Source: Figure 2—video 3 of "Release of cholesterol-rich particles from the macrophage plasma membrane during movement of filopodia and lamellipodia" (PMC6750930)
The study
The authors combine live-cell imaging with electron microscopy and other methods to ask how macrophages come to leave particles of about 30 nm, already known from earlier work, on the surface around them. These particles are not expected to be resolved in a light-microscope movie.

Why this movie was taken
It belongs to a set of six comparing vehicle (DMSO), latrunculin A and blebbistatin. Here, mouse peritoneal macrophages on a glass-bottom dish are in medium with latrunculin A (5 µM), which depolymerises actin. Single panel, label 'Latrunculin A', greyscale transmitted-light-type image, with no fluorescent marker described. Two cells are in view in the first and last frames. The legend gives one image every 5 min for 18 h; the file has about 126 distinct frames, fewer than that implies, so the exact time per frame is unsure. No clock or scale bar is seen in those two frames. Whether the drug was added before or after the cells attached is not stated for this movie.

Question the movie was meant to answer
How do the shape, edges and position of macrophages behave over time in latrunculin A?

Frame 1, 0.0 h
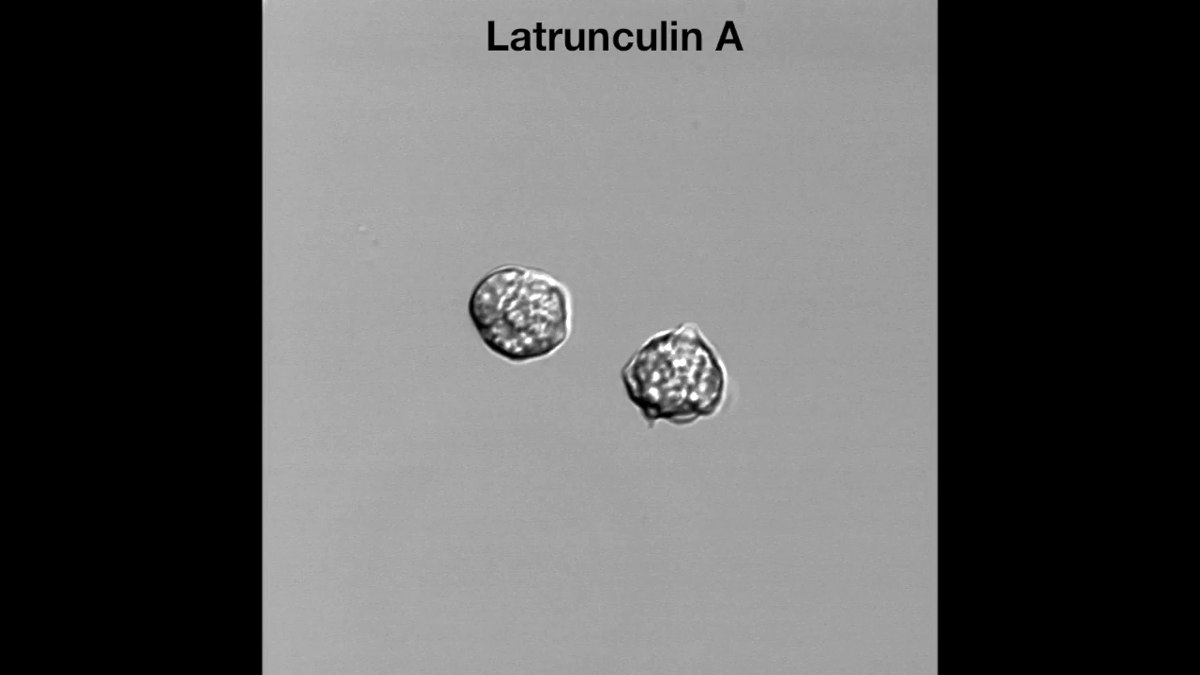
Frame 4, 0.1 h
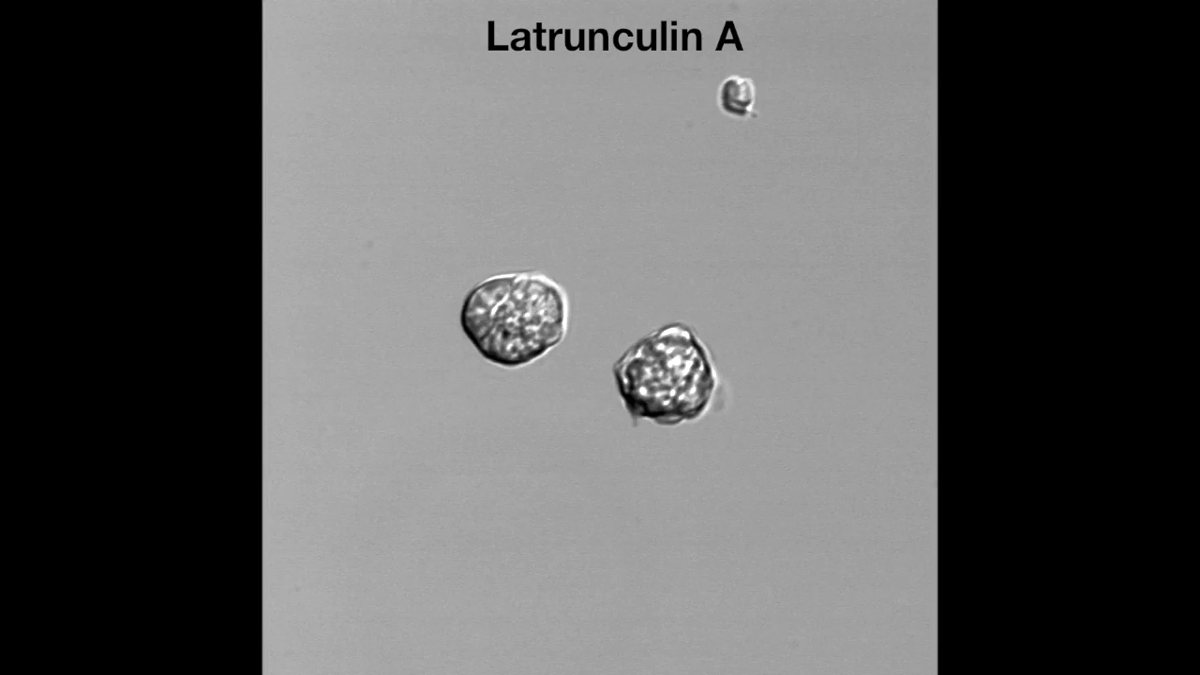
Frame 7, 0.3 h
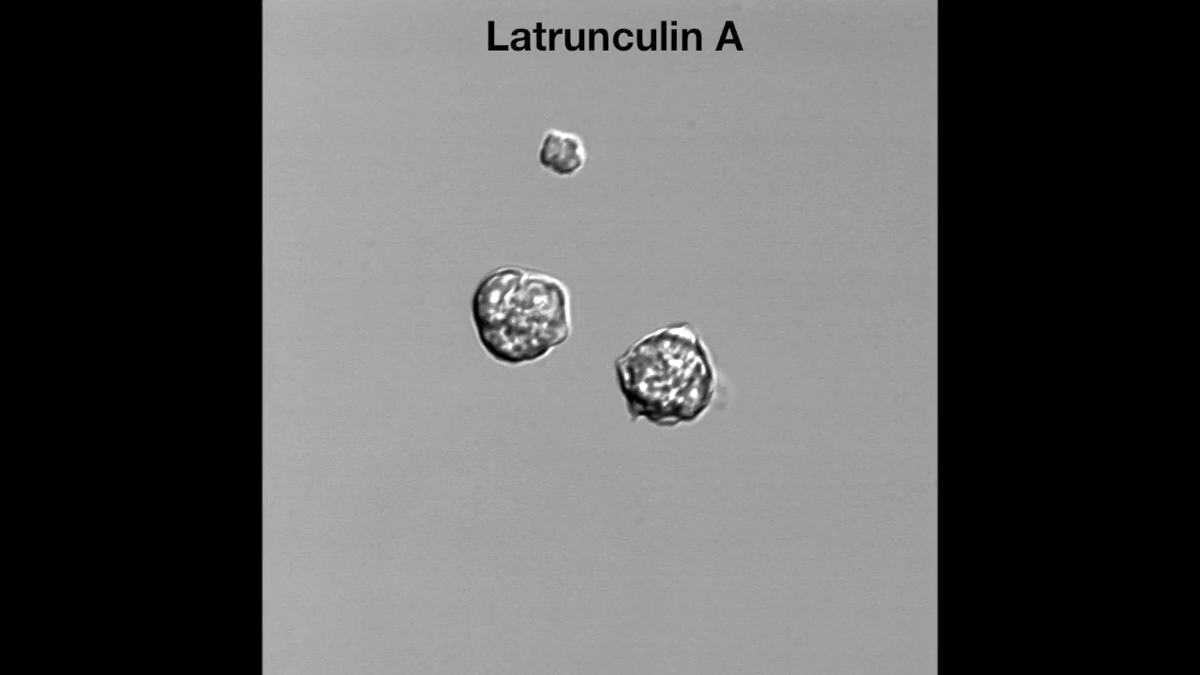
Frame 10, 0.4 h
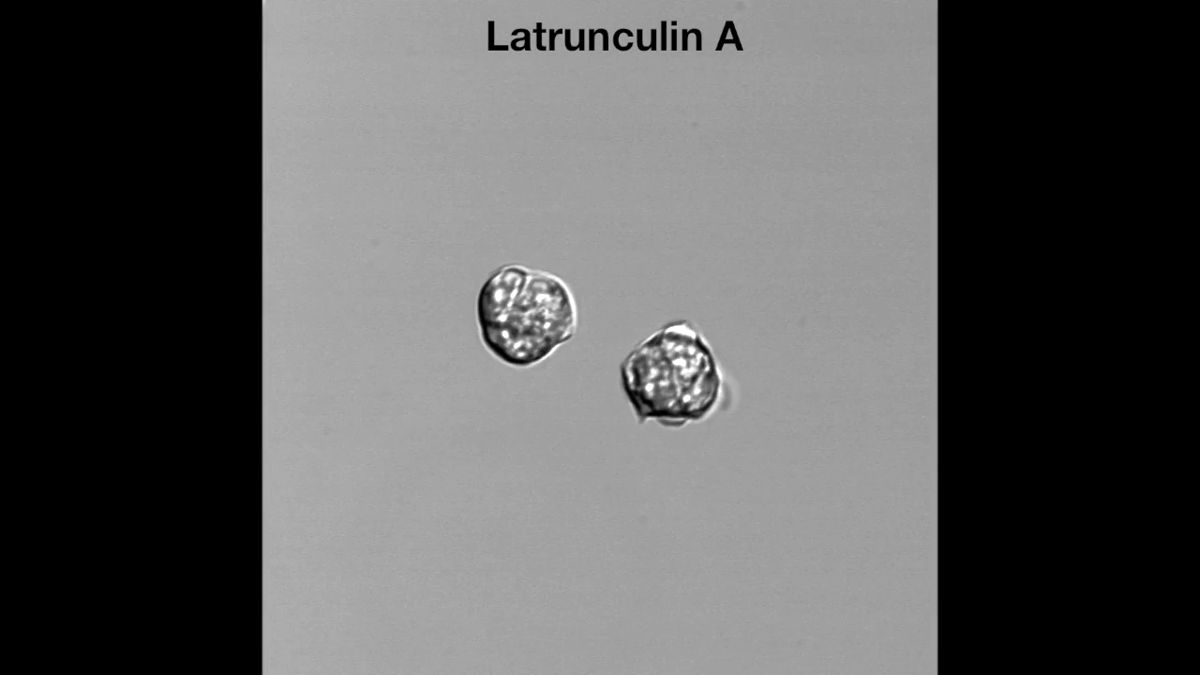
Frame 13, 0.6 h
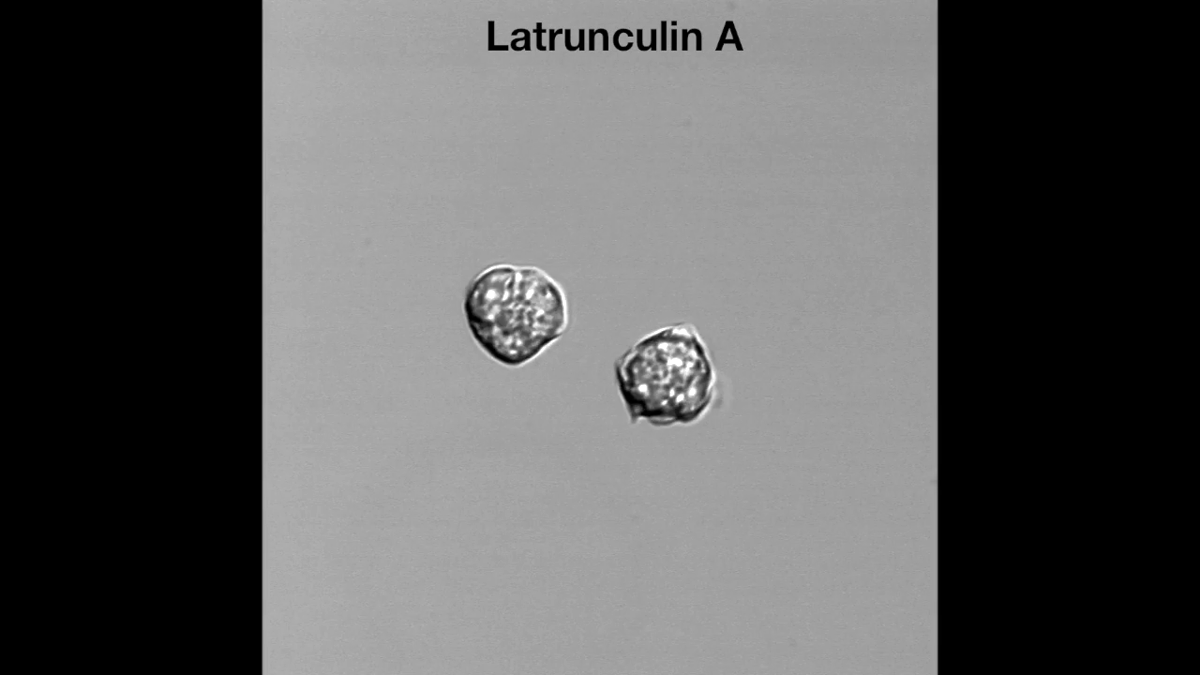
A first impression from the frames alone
Thin granule-free membrane skirt slowly grows and then persists despite latrunculin A. Seen: the early far-flank veil becomes a distinct loop at about 7-8 h, narrower rims appear on other flanks by 9.6 h, and the skirt is still there at 18 h while the granular body hardly widens. Earlier notes put the creep near 1% of a cell diameter per hour, slowing by 13 h. Established: latrunculin A sequesters actin monomers and prevents lamellipodial assembly. Inference: this may be spreading without lamellipodia, by adhesive membrane wetting the glass, microtubule support, residual actin, or blebs that stuck to the glass. It matters for the study because membrane held on the substrate could leave material there without normal lamellipodial withdrawal. Focus could exaggerate visibility, but not easily the fixed outer outline.

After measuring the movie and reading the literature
Macrophages still spread slowly in an actin-blocking drug
In an actin-blocking drug, the footprints of four of four filmed macrophages grew by 14-36% as thin margins appeared around rounded bodies that stayed in place; in one of the four, focus could explain the change.

What cannot be tested comes first: the movies carry no actin label, interference image or z-stack, so how the margin is driven, and whether it touches the glass in these cells, are inferred.

Latrunculin A removes the actin that pushes lamellipodia. The paper says treated macrophages were unable to project and retract them. The movie agrees about large lamellipodia, but shows something quieter. In the angular cell the granular body changes by 5% while the outer outline grows 36%, with 35 of 36 sectors advancing and none retreating. Its neighbour grows 14%, later. Both cells in the second latrunculin movie grow 28% and 27%, although their bodies also widen by 14% and 6%. That is four of four cells.

Focus matters. Video 3 loses a little sharpness as its rims widen, and for the neighbour this could explain the rim. The angular cell doubled its skirt width before most of that loss, and the video 4 cells grew with steady sharpness. Three of four are therefore secure. Blur did not create the outline, but a real change of focal plane was not simulated.

Two of the first reader's details fail. The angular cell's margin does not slow overall, and the outer edge is not fixed: it jitters, and short-term losses are about half to two thirds of gains. What lasts is the gain. Only 0.0-1.6% of the starting footprint is uncovered by the end, against 65% and 73% in two DMSO movies of migrating cells. Blebbistatin cells also spread with modest loss, 9-12%, so the pattern is not unique to latrunculin.

SEM in the paper shows a flat apron around one pre-treated cell, not mentioned in the legend. This favours a substrate-level margin, though it is another cell on another surface, and the filmed cells' treatment order is unstated.

Adhesion drawing membrane onto the glass, perhaps helped by bulges that settle, is my best explanation at about even odds. Residual actin is a serious rival, and microtubules are untested. Vero cells still spread in low cytochalasin D; adhesion can advance membrane along nanofibres without F-actin; yet protrusion, not passive adhesion, was found to dominate neutrophil spreading. New here is only the time course in four macrophages and its possible match to the apron.

This refines the paper and does not contradict its particle result. Phalloidin, interference imaging, fresh drug and washout on one cell would decide.

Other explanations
RESIDUAL OR RECOVERING ACTIN: about 0.3. For: late onset in one cell, continued growth, low net loss also in blebbistatin. Against: no visible ruffling; video 3 left and video 4 right slow late (0.004 and 0.018 px/image over the last 26 images). Untested: needs phalloidin or fresh drug.

MICROTUBULE-SUPPORTED EXTENSION: about 0.1. For: microtubules help other cells spread. Against: rounded aprons, no processes. Untested: needs nocodazole.

BLEBS THAT STICK: a route within the best explanation. For: lobes at video 3 right 20-30 deg and video 4 left 150 deg. Against: most of the late rim is concentric in video 3 right and video 4 right.

FOCUS CHANGE OR FLOATING MEMBRANE: about 0.1 for all four cells, about 0.4 for video 3 left alone. For: width tracks falling sharpness in video 3 (r -0.53, -0.71). Against: steady sharpness in video 4; early growth in video 3 right; SEM apron.

MEMBRANE LEFT BY A SHRINKING BODY: about 0.03 overall. For: paper's post-adherence particle rings, transient body dip in video 3 left. Against: outlines move outward and bodies end no smaller in 4 of 4.

SEGMENTATION OR COMPRESSION: about 0.02; rise holds at two thresholds and by eye.

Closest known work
Nearest: PMC6310885 (opened, passages). Vero cells in 30 nM cytochalasin D still spread, to a smaller area, over 3 h. Same: spreading persists under an actin inhibitor. Different: low dose, fibroblast-like cells, not a thin skirt in latrunculin A.

PMC6750930 (source, opened): same cells and drug; SEM shows an end-point apron but growth over time is not reported.

PMC9455874 (opened, passages): passive against protrusive spreading of neutrophils; finds protrusion dominates, which weighs against adhesion-only as a general rule, and cites that latrunculin A or cytochalasin B eliminates the rapid phase of fibroblast spreading.

PMC6202395 (opened, passages): endothelial membrane advances along bacterial pili in cytochalasin D. Same: adhesion-led advance without F-actin. Different: nanofibres, short-lived.

PMC4938087 (opened, passages): latrunculin in Dictyostelium signalling; not margin growth.

PMC3989058 (abstract opening only): bleb review.

Left as new: the time course of a thin margin in four latrunculin-treated peritoneal macrophages, and its possible match to the paper's unremarked SEM apron.

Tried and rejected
Focus as sole cause rejected for 3 of 4 cells, not for video 3 left. Repeated frames as a fault: de-duplicated. Whole-margin slowing of the angular cell: not found. A fixed outer edge: rejected as stated. Strictly one-way growth: rejected; only net. Latrunculin-specific absence of withdrawal: not claimed, because blebbistatin loss is also low. A first measurement ran out of memory and was rerun. Ten title-and-abstract searches found no report in latrunculin-treated macrophages; older or closed papers could have one.

